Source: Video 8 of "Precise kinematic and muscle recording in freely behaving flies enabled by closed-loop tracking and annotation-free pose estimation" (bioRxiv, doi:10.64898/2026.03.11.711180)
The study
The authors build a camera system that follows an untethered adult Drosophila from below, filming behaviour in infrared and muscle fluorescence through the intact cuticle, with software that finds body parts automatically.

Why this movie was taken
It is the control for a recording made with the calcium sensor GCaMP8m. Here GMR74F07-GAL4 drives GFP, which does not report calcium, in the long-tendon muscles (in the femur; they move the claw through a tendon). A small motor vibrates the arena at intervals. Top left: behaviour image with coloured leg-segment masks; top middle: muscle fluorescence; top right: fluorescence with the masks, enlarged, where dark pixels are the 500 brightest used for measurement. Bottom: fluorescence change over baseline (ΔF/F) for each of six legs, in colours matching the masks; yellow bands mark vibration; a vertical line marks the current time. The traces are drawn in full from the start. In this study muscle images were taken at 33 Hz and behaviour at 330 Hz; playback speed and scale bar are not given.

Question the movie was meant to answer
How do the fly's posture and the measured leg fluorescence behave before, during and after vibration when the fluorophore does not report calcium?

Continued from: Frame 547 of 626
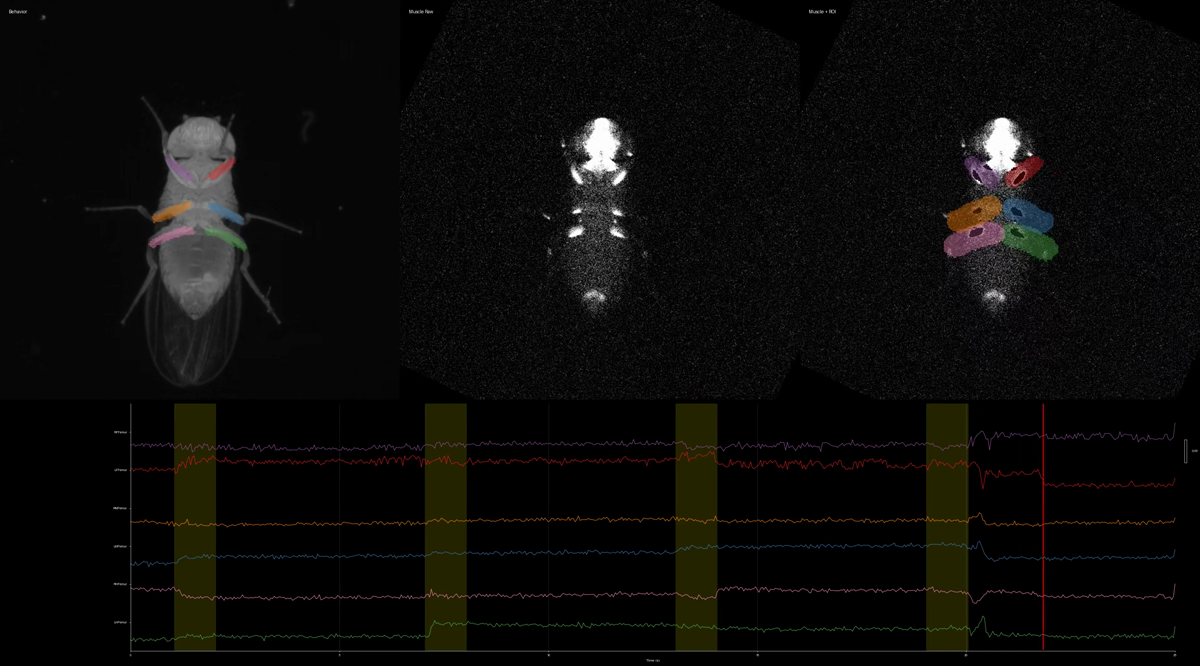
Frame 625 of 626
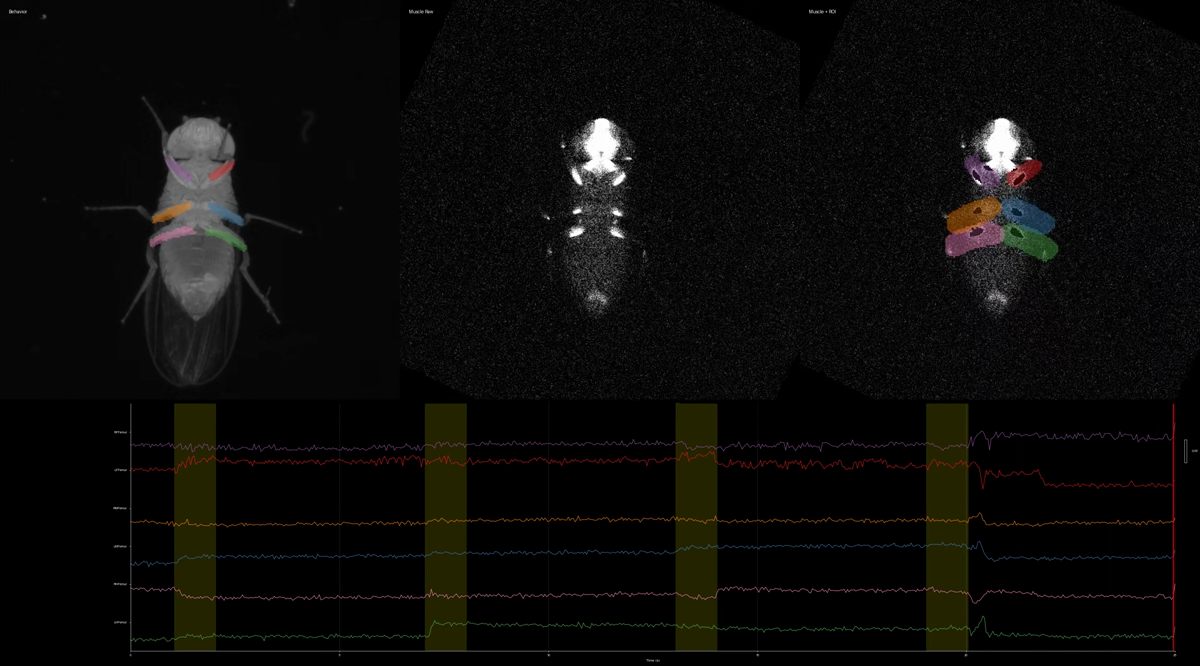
The fly ends the recording at rest: it finishes drawing back its left foreleg in the first tenth of a second of this interval, then keeps all six feet planted and its trunk in place. That last retraction has produced another stable stance, probably held by tonic muscle activity, joint stiffness and foot adhesion.

Left foreleg ΔF/F reaches its lower level as the retraction ends and stays there while the leg is still, and the other traces remain nearly level until the last moment. As after the earlier steps, each leg's GFP offset lasts as long as its posture, without calcium reporting. At the very last samples all six traces tick upward together, although no foot or trunk movement is seen. A simultaneous rise in every leg of a motionless fly, confined to the edge of the recording, is better explained by processing at the end of the trace than by muscle activity.

The abdominal-tip GFP holds bright for about two seconds, then dims by roughly a fifth in the last second while the legs stand still and no vibration plays, consistent with continuing movement of the terminal segments or hindgut.

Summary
A standing fly senses vibration mainly through leg mechanosensors, whose circuits can adjust limb posture. In courtship, vibration detected by the femoral chordotonal organ makes females stop (PMC8445324), so staying put here is not surprising. Long-tendon muscles pull the claw tendon, but GFP cannot report their calcium. Times take the axis ticks as 5 s, which the width of the barely legible labels supports; each vibration then lasts 1 s, every 6 s.

The fly rested until the first vibration (1–2 s), then drew its right foreleg inward and shifted its trunk. In the second (7–8 s) it moved its left hindleg rearward and drew its left foreleg back. In the third (13–14 s) it drew the right foreleg inward again, and the right hindleg stepped rearward at offset. Each stance outlasted its trigger. It stayed braced through the fourth (19–20 s). Its largest readjustment began within about 0.1 s of offset: the trunk yawed and moved forward while forelegs, left midleg and left hindleg stepped, and all feet were still again by about 20.6 s. The left foreleg retracted without vibration at about 21.8 s, and the fly ended at rest.

GFP ΔF/F mostly held level between movements and often stepped or swung with posture, probably through femur angle, muscle depth, mask overlap and head glow.

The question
Largely answered for one fly. Before vibration the fly stood still and ΔF/F was nearly flat (frame 1 onward). Vibration produced no shared rise across the six legs, but small movements came with lasting, leg-specific offsets of either sign (frames 35, 183, 349). After vibration, offsets persisted while stance held (frames 115, 261). The largest swings followed the fourth vibration, during stepping (frames 507–523), and one drop came without vibration (frame 547). The match with stepping is loose: the left foreleg moved in the second bout with little ΔF/F change, and planted legs changed when the trunk moved over them.

The companion GCaMP8m recording (Video 7), drawn with the same-sized and apparently same-labelled scale bar, behaves differently: all six traces rise in all five vibrations, by at least about 0.3 of the bar, and fall back afterwards. In its third bout they rise before any foot steps. Here only 5 of 24 leg-and-vibration cases reach that size, and most of those persist as steps. A synchronous, transient rise in six legs is therefore absent with GFP, but a lasting step in one leg could be posture. The scale value is illegible, and there is one fly per movie.

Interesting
1. Abdominal-tip GFP twice dimmed by about 30% and spread while the legs stood still, then began to recover within about 0.1 s of vibration onset (dim at frames 179 and 329; recovered at 261 and 349); it dimmed again at the end without vibration. Vibration may trigger movement of the terminal segments or hindgut. I am fairly sure the change is reversible, but unsure of the tissue, and two onsets could be coincidence. Dissection to map expression, and many vibrations timed to dim and bright phases, would test this.

2. The legs that moved varied between bouts, and larger adjustments twice came at offset (frames 429, 507). The fly may respond to loss of vibration, or correct whichever leg is most strained. Confidence is low from four bouts. Varying vibration duration, sham trials and silencing the femoral chordotonal organ would separate these.

3. Distal hindleg GFP spots appeared or brightened with rearward steps and faded as the femurs swung back (frames 183, 429, 523). Each leg has a second long-tendon muscle in the tibia (PMC13310938), so they may be that muscle near the knee, or distal femoral tissue exposed by rotation. I am moderately sure of the link to posture, but not of identity. Confocal imaging of legs at set joint angles would tell.

